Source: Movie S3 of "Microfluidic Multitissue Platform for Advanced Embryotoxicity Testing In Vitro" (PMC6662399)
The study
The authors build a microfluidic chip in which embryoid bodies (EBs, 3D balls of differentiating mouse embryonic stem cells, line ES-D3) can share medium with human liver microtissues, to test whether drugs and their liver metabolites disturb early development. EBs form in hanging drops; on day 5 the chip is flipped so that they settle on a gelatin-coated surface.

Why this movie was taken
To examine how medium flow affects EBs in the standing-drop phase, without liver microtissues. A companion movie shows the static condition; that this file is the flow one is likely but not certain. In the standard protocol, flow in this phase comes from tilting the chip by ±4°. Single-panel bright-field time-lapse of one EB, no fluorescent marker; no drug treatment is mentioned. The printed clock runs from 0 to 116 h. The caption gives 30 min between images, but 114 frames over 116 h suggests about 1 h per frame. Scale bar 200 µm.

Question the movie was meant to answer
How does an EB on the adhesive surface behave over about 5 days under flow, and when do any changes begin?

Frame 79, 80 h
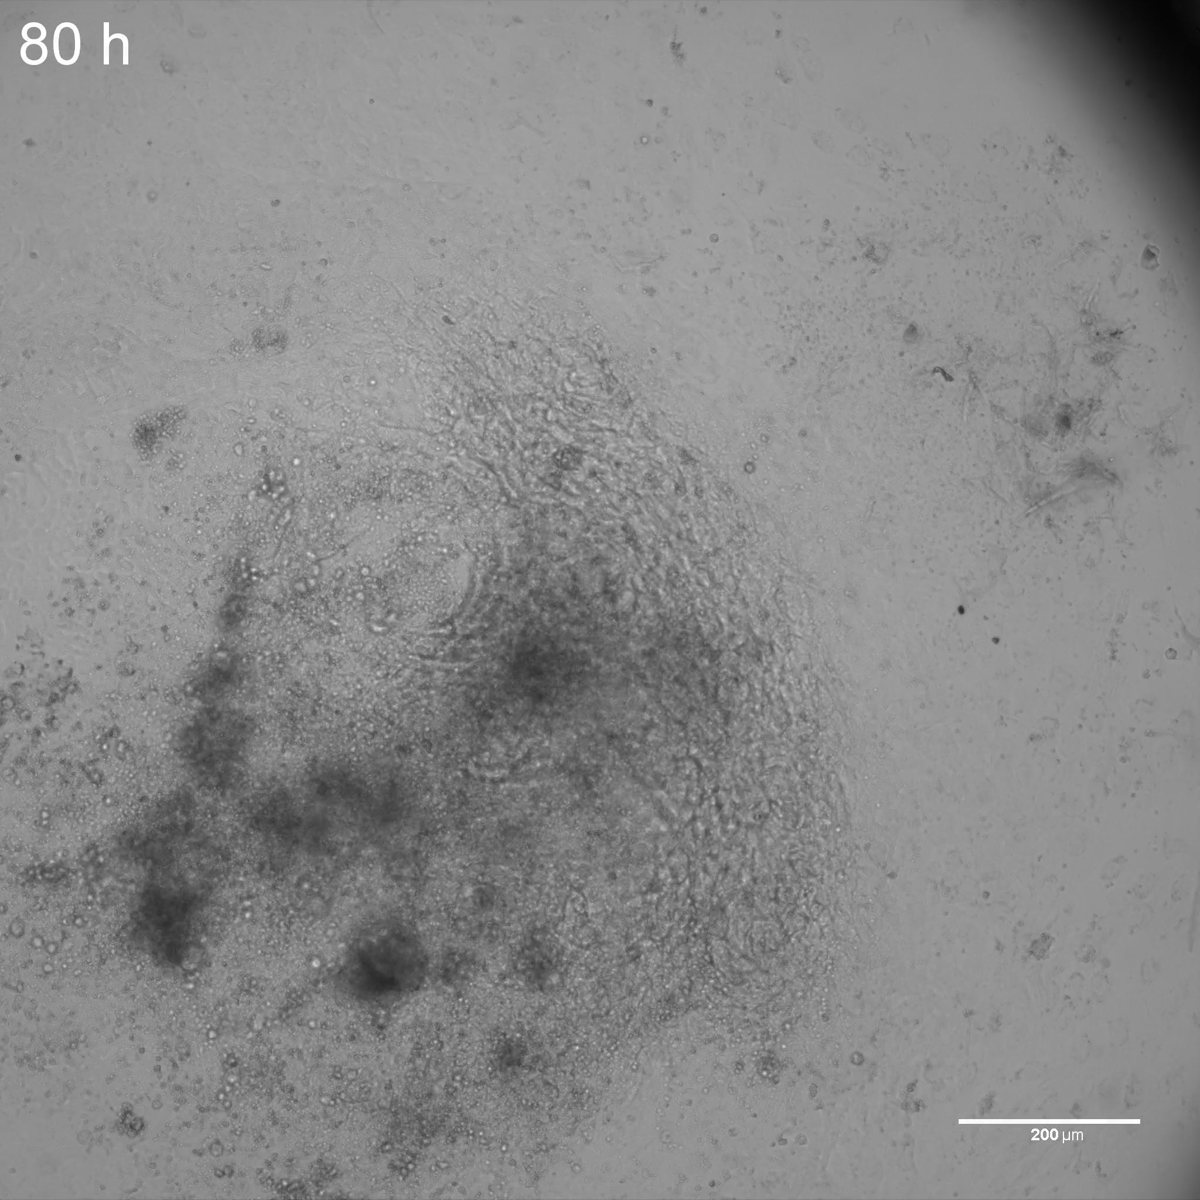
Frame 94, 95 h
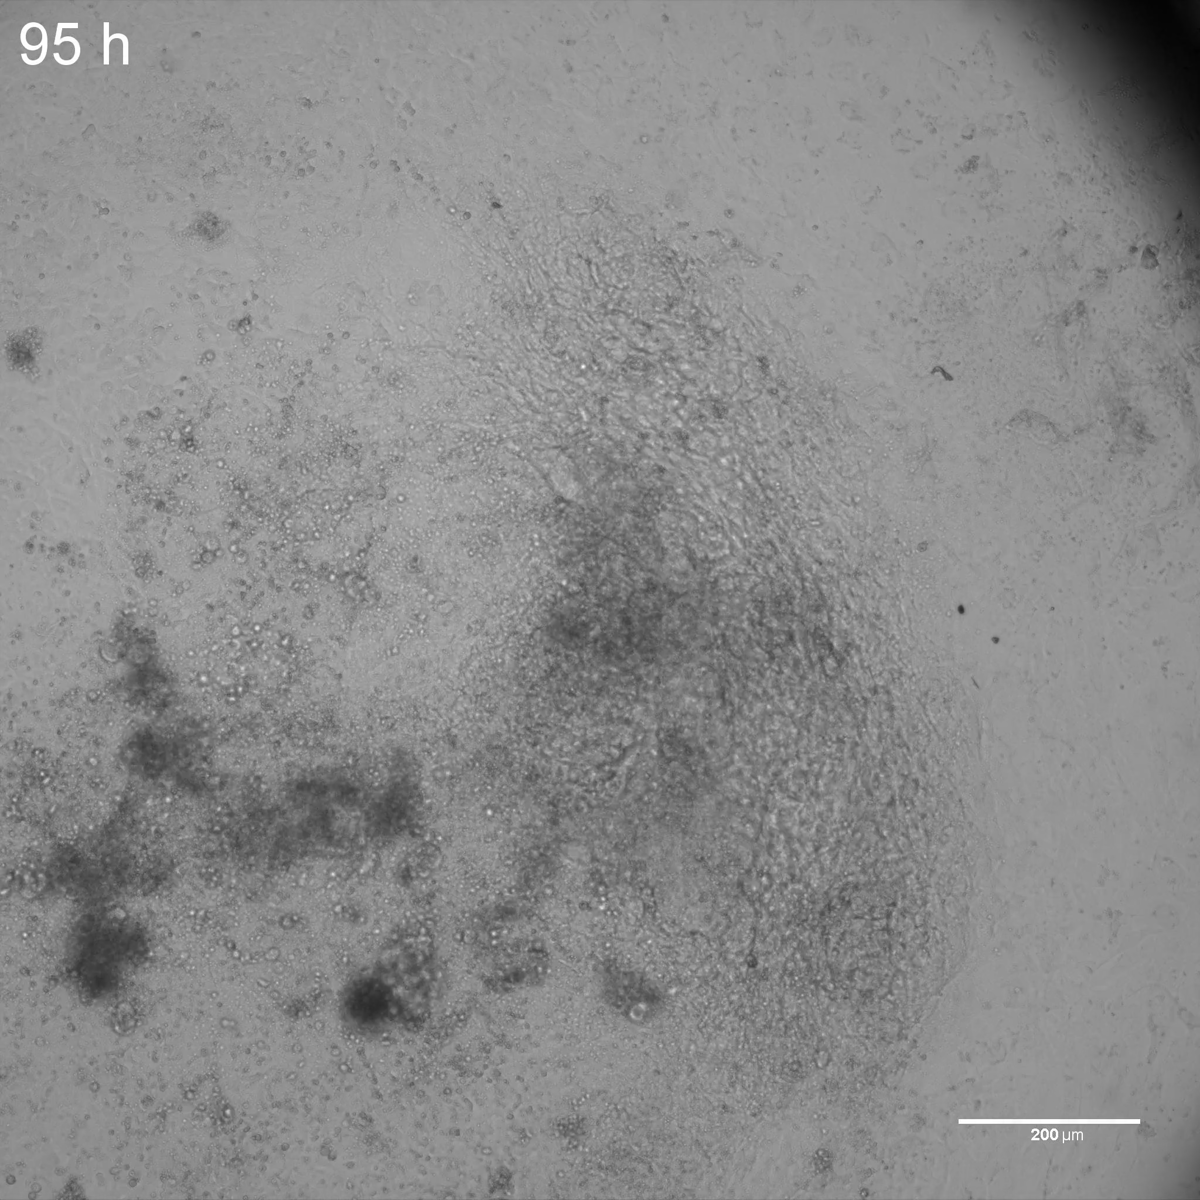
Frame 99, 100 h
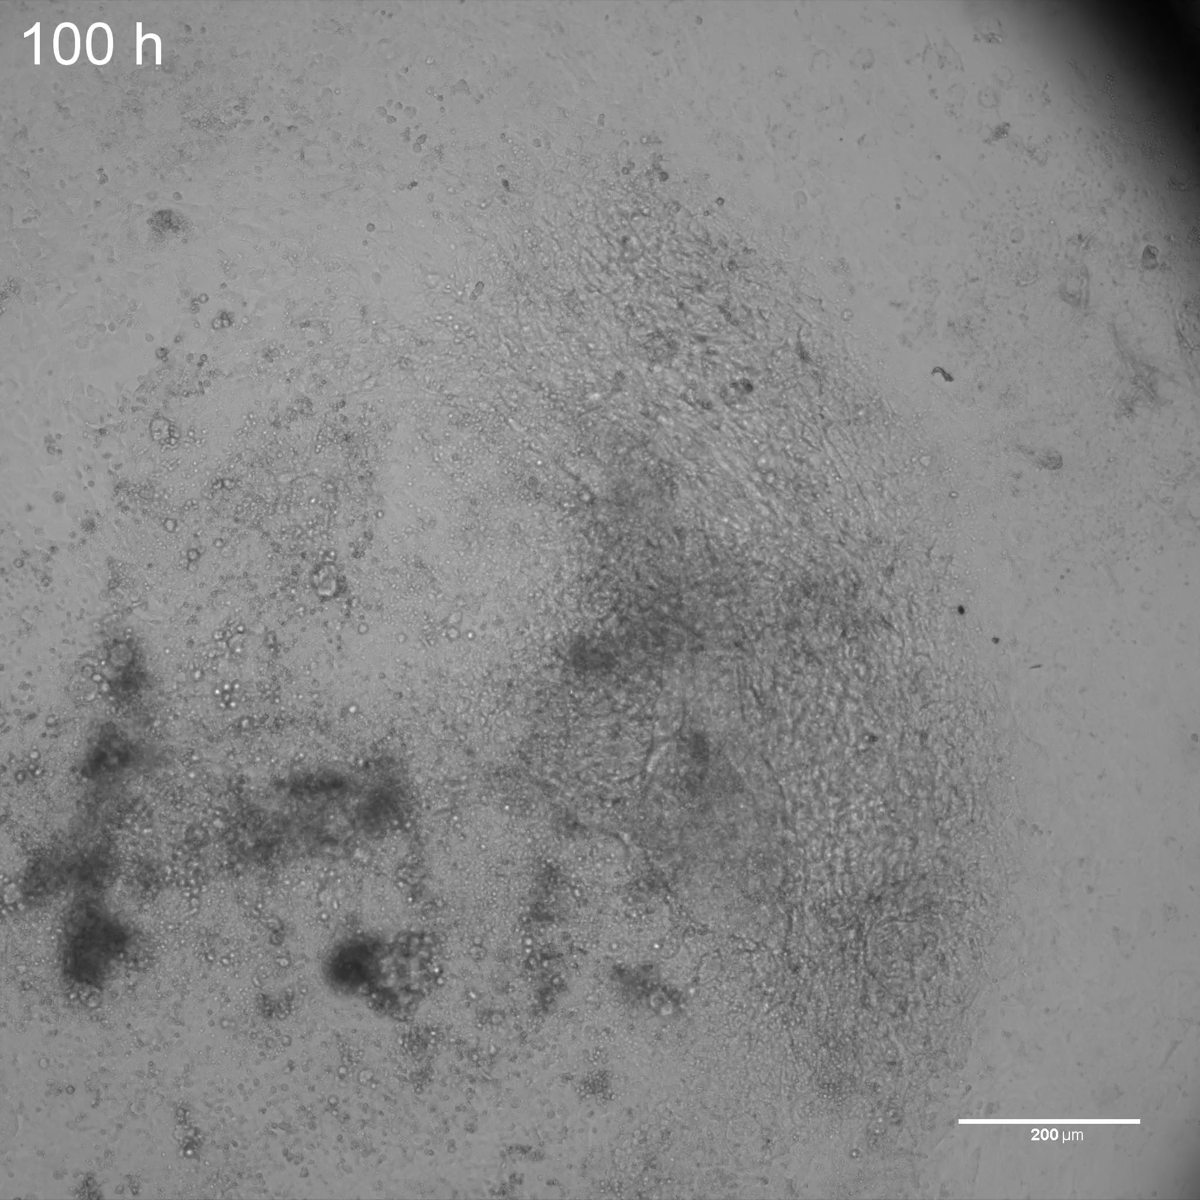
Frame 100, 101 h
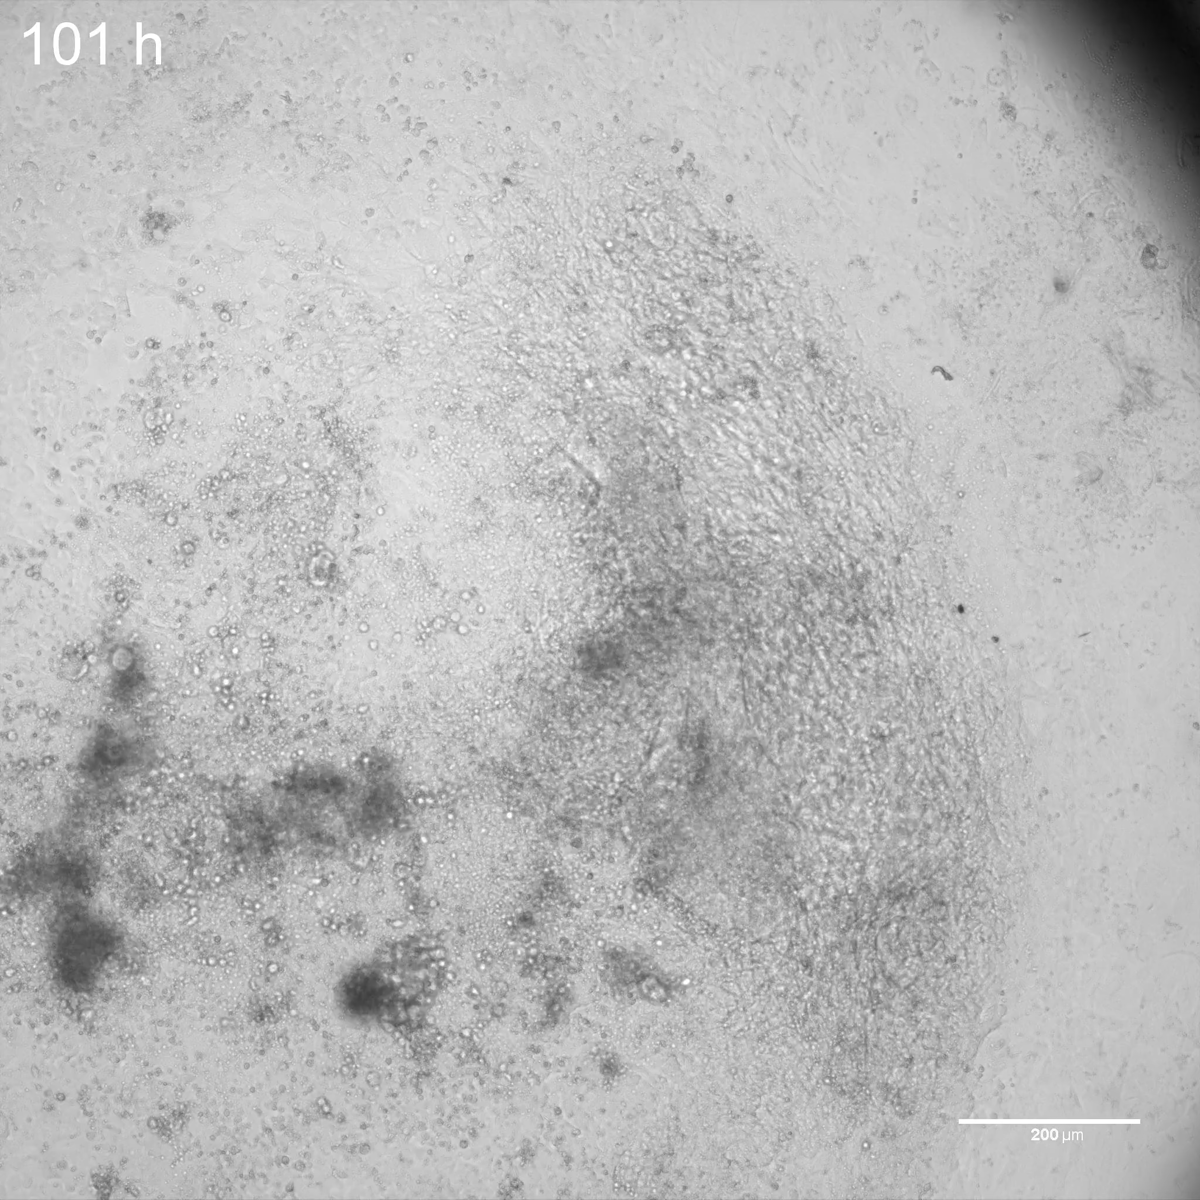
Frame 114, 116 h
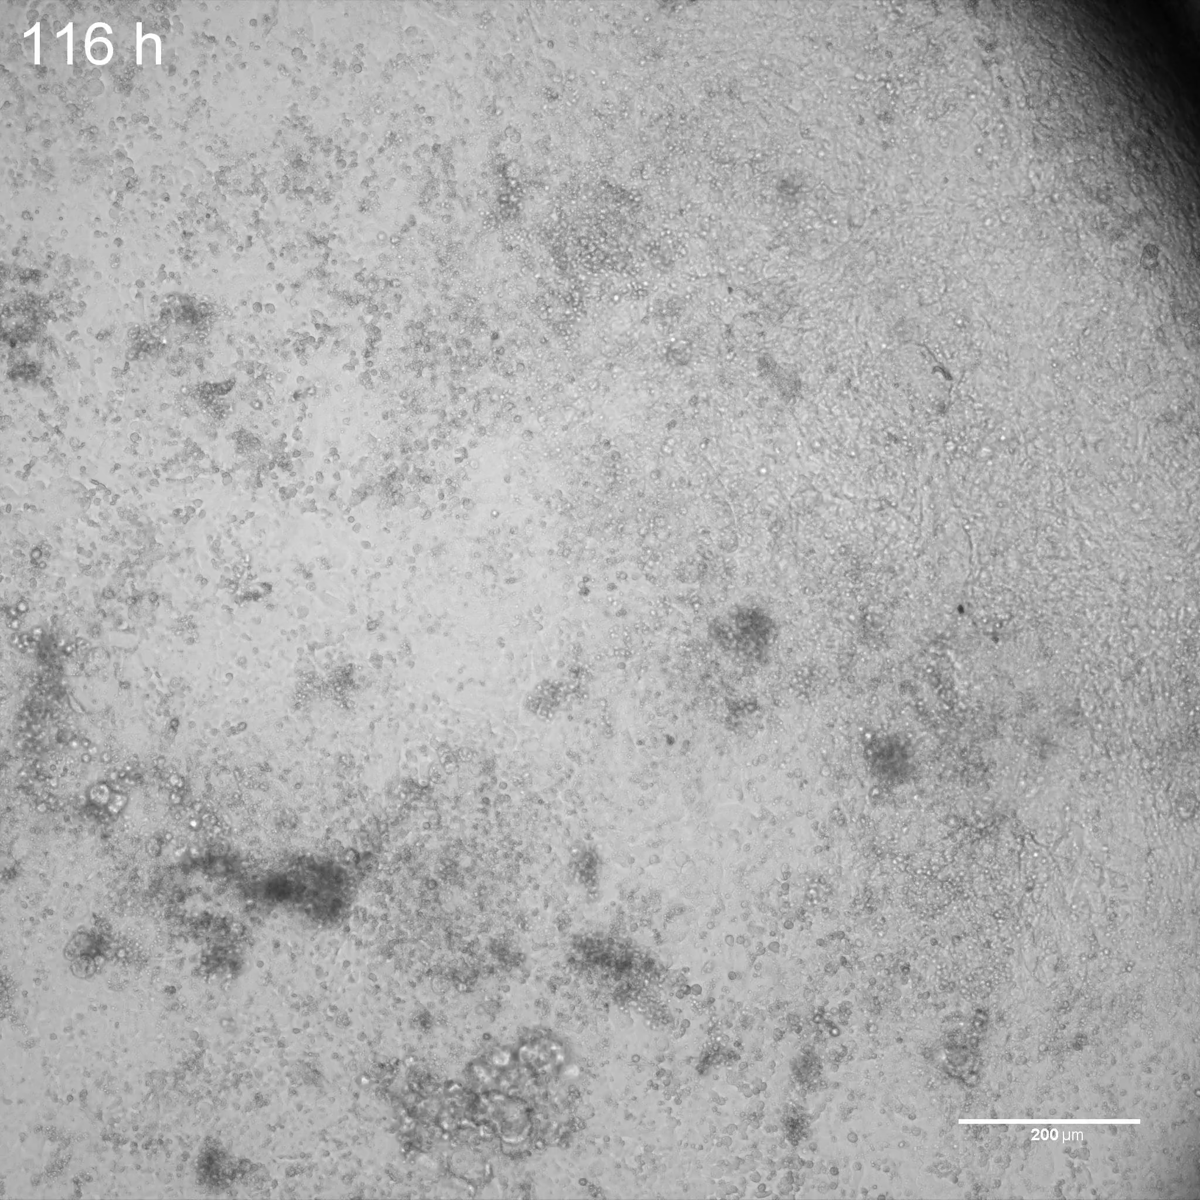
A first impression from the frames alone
The packed front speeds up about fivefold right after a disturbance. Frames: for more than 30 h the front advances about 8-10 µm/h. Right after the step in brightness and displaced debris at 101 h it covers roughly 200 µm at about 40-50 µm/h, past marks that stay fixed on the floor. The tissue then leaves the old centre as a curved band of aligned cells. Tissue motion behind the front is fastest at 101-103 h and then decays. Inference: fresh medium or serum could have switched on collective migration. Alternatively, stored tension or a detachment could have released a pre-stretched upper layer, and the decay fits relaxation. A fast change in an embryotoxicity readout set off by handling would matter for the assay.

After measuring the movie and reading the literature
Tissue speed-up may be a clock artefact
In one film of one embryoid body the spreading tissue suddenly covers about 5.5 times more ground per frame, but loose cells elsewhere also change faster from the same frame, so the frames may simply have been taken further apart while the printed clock ran on evenly.

The test that would settle this, reading original image timestamps, cannot be run, and one test partly contradicts my preferred reading. What follows concerns one event in one film.

The jump is real per frame. In 5 of 5 bands the tissue edge goes from about 8.2 µm per frame (frames 84-99) to about 46 µm per frame (frames 100-104), after an intermediate step of 11-18 px. A floor mark stays within 0.2 px, so the stage did not move.

Whether the tissue went faster per hour is another matter. All 17 clock labels tested fit one even rule with no break at frame 100, and in 3 of 3 films the caption's 30 min disagrees with the labels. If the clock was computed from frame number, it would hide a change of interval. The single large, nearly uniform brightness step falls on the same frame.

Material away from the edge offers a rough second clock. From frame 100, similarity between neighbouring frames falls in 83 of 90 patches, and it is still lower late in the film in 78 of 90. Brightness scaling alone does not produce this. In 4 of 4 regions the transitional step equals one to three earlier frames, in line with the front's roughly two. Both sides of the outgrowth move out faster. These results favour a longer interval.

Against it, the factors are unequal: about 2-3 earlier frames on the right, 4-6 in the upper middle, over 10 in the lower middle and left. The right side partly recovers, and tissue displacement decays by frames 106-110, although few windows match there. Wall contact and different material could account for this, but neither was tested. A 30 min interval would also put spreading onset near 20 h, against the paper's mean delay of about 40 h.

Fresh medium remains possible. Methods list exchanges at 48, 72 and 96 h after flipping, but neither of the two earlier times shows a burst or brightness step, and the paper does not say this film had exchanges. Tension release and altered flow are less likely but not excluded.

The paper does not report the event; Figs 3, S3 and S4 do not show it. Stimulated sheet acceleration is known in other cells. I put a clock artefact at about 55%. The per-frame jump is seen; its cause is not. Rates across frame 100 should not be taken from this clock until timestamps are checked.

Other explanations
1) Fresh medium or serum, about 22%. For: Methods list exchanges on days 7, 8, 9 (48, 72, 96 h after flipping), the last near printed 101 h; partial decay of motion; unequal factors; outward movement of the edge begins near frames 52-53, a few hours after printed 48 h. Against: near printed 48 h (frames 43-62) the edge moves smoothly with no jump; near printed 72 h the front runs at 6-10 px/frame; no brightness step at either, so 0 of 2 earlier planned exchanges show a burst. It is not stated that this mono-culture film had exchanges. The floor mark stays put, whereas a real repositioning of about 89 px is seen at frame 33.
2) Stored tension or partial detachment, about 10%. For: decaying motion, curved band leaving the centre. Against: 5 of 5 bands advance at similar speed with a packed edge; opposite side also moves out; patches outside the sheet also change.
3) Lasting change in flow or tilting, about 10%. For: strongest change is in loose material (left, lower middle). Against: a sheet crawling outward on both sides.
4) Stage drift, focus or brightness scaling faking motion, under 3%: fixed mark, brightness-only control negative; focus was not separately measured.

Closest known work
Nearest biology: PMC3435317 (opened, passages): HGF/SF changes and accelerates collective migration in a wound assay, layer by layer; same idea of stimulated sheet movement, but other cells, known treatment, known timing. PMC5691206 (opened, passages): cell aggregates spread with area linear in time, no sudden change. PMC6662399 (source, passages, figures listed): delayed spreading only. PMC5460121 (title and opening seen, not opened). Left as new: nothing established; only an unreported per-frame jump of uncertain cause.

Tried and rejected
First coordinates missed the floor marks; redone. Small-window matching lost the tissue after frame 100; a larger run printed nothing and was redone at lower resolution. Right-tissue similarity reaches its floor within about 3-4 frames, so it cannot size the interval well. Lag-6 displacement before the event failed on the right. Static-movie similarity was near its floor at lag 1, giving no calibration. A shared handling event between Fig. S4 and this movie could not be established. My first version leaned on one lower-middle region and said the change does not fade; four regions show unequal factors and a partial recovery on the right, so I lowered the probability.

